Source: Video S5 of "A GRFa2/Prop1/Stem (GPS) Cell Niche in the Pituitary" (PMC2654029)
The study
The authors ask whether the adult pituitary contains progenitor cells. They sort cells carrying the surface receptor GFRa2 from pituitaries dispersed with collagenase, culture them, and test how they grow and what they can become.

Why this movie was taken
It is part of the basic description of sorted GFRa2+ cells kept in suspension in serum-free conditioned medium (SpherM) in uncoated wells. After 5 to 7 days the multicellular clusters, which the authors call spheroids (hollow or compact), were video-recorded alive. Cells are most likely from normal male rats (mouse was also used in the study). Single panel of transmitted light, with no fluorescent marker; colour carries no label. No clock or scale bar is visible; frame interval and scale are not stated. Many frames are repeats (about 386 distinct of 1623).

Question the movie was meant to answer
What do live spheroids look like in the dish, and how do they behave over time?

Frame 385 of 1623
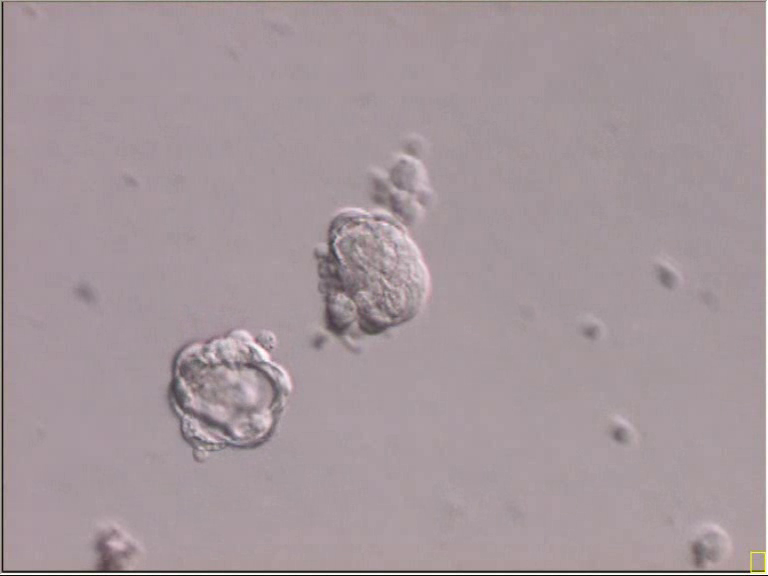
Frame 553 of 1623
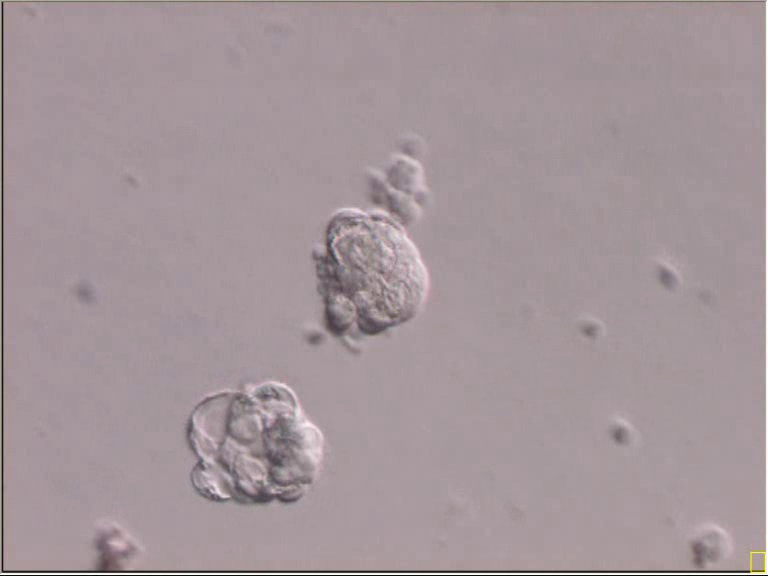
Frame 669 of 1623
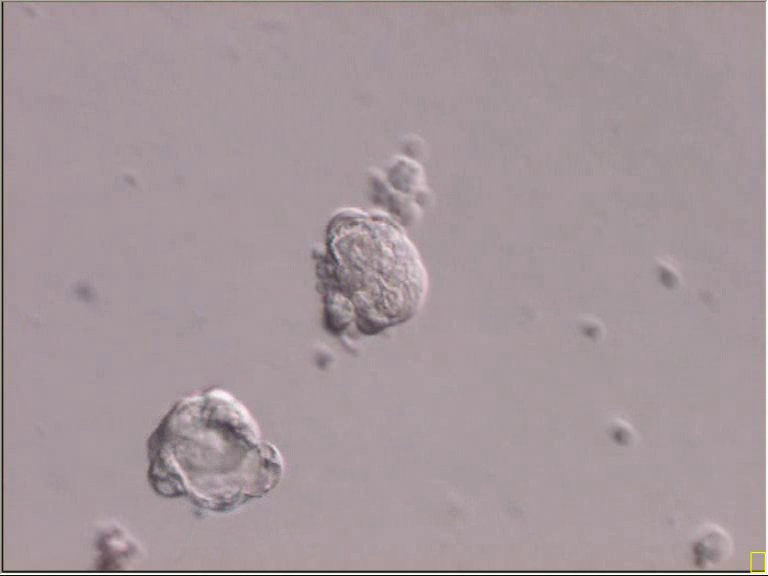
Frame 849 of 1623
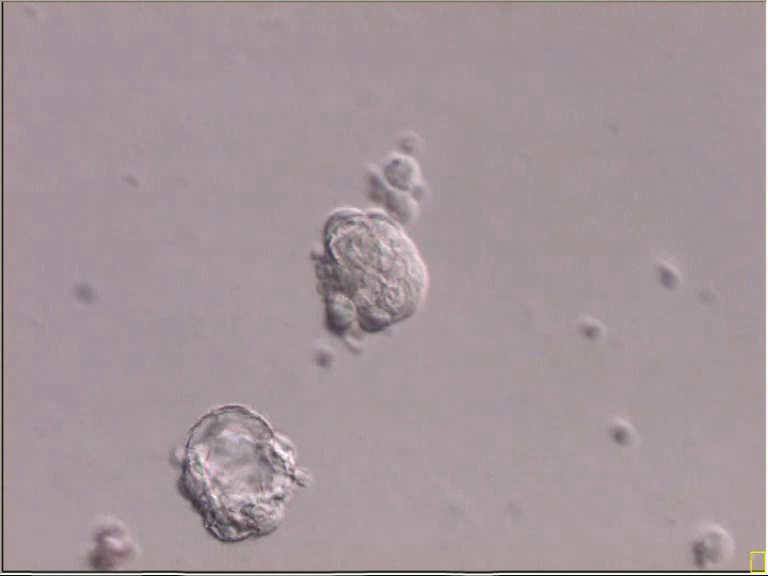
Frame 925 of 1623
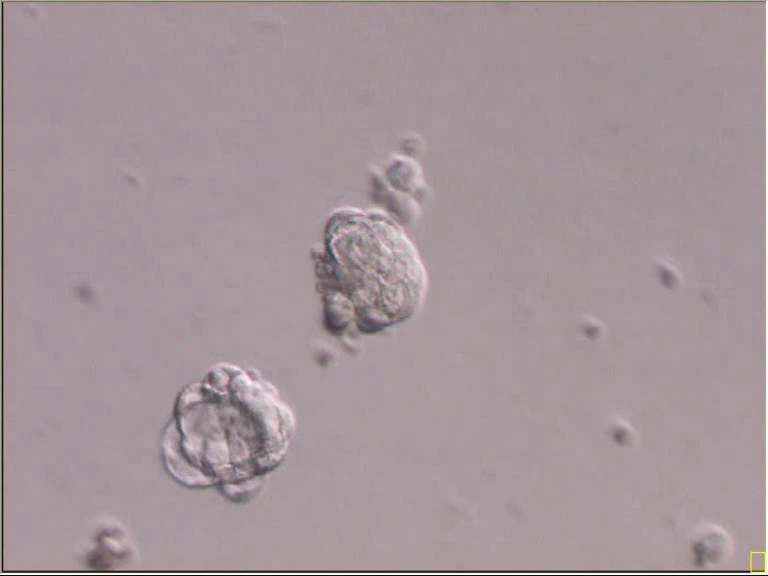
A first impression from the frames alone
A free neighbouring cell moves against the spin direction, as expected near a self-driven rotor. Seen in the frames: while the hollow spheroid spins anticlockwise almost on the spot (556 to 649), the small cell shifts by about a fifth of a spheroid diameter. It moves partly toward the spheroid and partly around it clockwise, opposite to the spin. The cell had hardly moved in the preceding stretch and almost stops once the spheroid leaves. Established: a body turned by outside torque drags nearby fluid round in its own sense, whereas cilia on a torque-free body push nearby fluid backward, against the body's rotation. Inference: this one cell may be a natural flow tracer favouring surface-driven rotation over passive turning. My notes recorded the drift but not its direction. A single tracer, possibly at another depth or tethered to the compact neighbour's lower tail, is weak evidence.

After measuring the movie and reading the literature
Loose cell drifts against a spinning cell ball
While a hollow ball of pituitary cells turned anticlockwise nearby, one loose cell slid a short way towards it and clockwise around it; fluid driven by the ball's cilia is the likeliest cause, but the cell stayed almost still at other similar moments, so this is weak evidence.

The event is real, but it is one cell in one clean event. As the hollow spheroid turns anticlockwise beside it, a loose blurred cell slides about 22 px between frames 553 and 643: 13 px towards the spheroid and 18 px clockwise around it. The compact neighbour shifts under 1 px, and three distant specks are steady to about a third of a pixel.

The cause is untested. No beads were present, and I could not resolve cilia on this spheroid. The first reader argued that motion against the spin marks a self-driven body. Two details favour driven fluid. The cell moves inward while the spheroid drifts towards it, where a passively moving body should push fluid ahead. And when the spheroid then jumps 50 px away, the cell moves only 2 px. The paper says moving cilia frequently sit at one pole of such spheroids (Figure 4A).

I then counted all close moments. Of 14 windows with measurable drift, 9 oppose the spin and 5 go with it; all 6 with drift above 3 px oppose it. Those 6 come from only two episodes, with opposite spin senses, and in the earlier one the cell was mostly moving along with the retreating spheroid.

Several measurements go against a simple rule. In frames 385-463 and 850-1051, under the same anticlockwise spin, the cell crept slightly with the body. I had thought the drift needed the granular side to face the cell, but at 925-970 it seems to face it again at 120-125 px with almost no drift. In Video S4 a similar cell stayed within about 2 px as the hollow spheroid passed, at about 90-120 px by eye. A cell stuck to the floor could explain that. A red clump kept drifting left after the spin reversed.

A torque-free ciliated sphere is a standard model, and that condition constrains its overall swirl, so (my inference) tracer direction should depend on where the cilia are and on nearby walls, not only on spin. A strand, passive near-wall flow, or a cell changing depth remain possible.

The source passages I read report cilia and active movement but no tracer motion. Self-spinning ciliated airway spheroids are already measured and linked to ciliation pattern. I rate this a correctly seen, minor event, probably ciliary flow (about 50%), of low interest.

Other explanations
1) Strand or tether to a spheroid, about 15%. For: a thin tail nearby; slow partial return over the next 950 frames. Against: no fast recoil at 649-670; an attachment on the anticlockwise-turning right edge would go up, not down.
2) Passive displacement flow of a moving body with wall and neighbour effects, about 13%. For: at 175-250 (70-88 px) the cell went the same way as the retreating spheroid. Against: inward motion during approach; no response to the fast departure at 649-670.
3) Sinking, rolling or own movement of the cell, about 14%. For: focus changes; drift absent in similar geometry at 925-970. Against: in 553-643 the motion coincides with the close approach.
4) Wider current or stage drift, about 3%. Against: specks still to a fraction of a pixel. A red clump drifts left, but in the same direction after the spin reverses.
5) Outside torque on the spheroid, about 5%. Predicts drift with the spin, opposite to the event; the small with-spin drifts elsewhere keep it open.

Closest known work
Nearest opened: PMC12467051, AggreBots (passages): ciliated human airway spheroids spin and translate, quantified; same kind of motion, different tissue, no neighbour-cell flow in passages read. What is left as new is only one bystander cell's drift beside a rat pituitary spheroid. PMC2654029 (passages opened): same movie; reports cilia and active movement, not this drift. PMC5070036, Volvox squirmers with swirl (passages opened): free-swimming sphere with zero total torque rotates by surface action; same physics, other organism. PMC10811512, Anthrobots (passages opened): cilia-powered spheroids, ciliation pattern linked to movement type; no opposing tracer in passages read. PMC11920404, Rathke's cleft cyst review (not opened, abstract only): ciliated lining of the related human cyst.

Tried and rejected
Stage drift (rejected by specks). First control tracks with mis-scaled seeds and template matching were replaced; first hollow segmentation was redone in a check. Cell track is unreliable at about 139-160, when the cell is hidden. Edge-fringe roughness as a cilia detector failed. Automatic S4 spheroid distance failed because the two spheroids merged, so the S4 distance of about 90-120 px remains by eye from a check. Red clump as a second tracer does not follow spin. Texture-pole bearing is noisy (-106 deg at 553, +105 at 508). The pole-facing rule was checked by eye and not upheld.

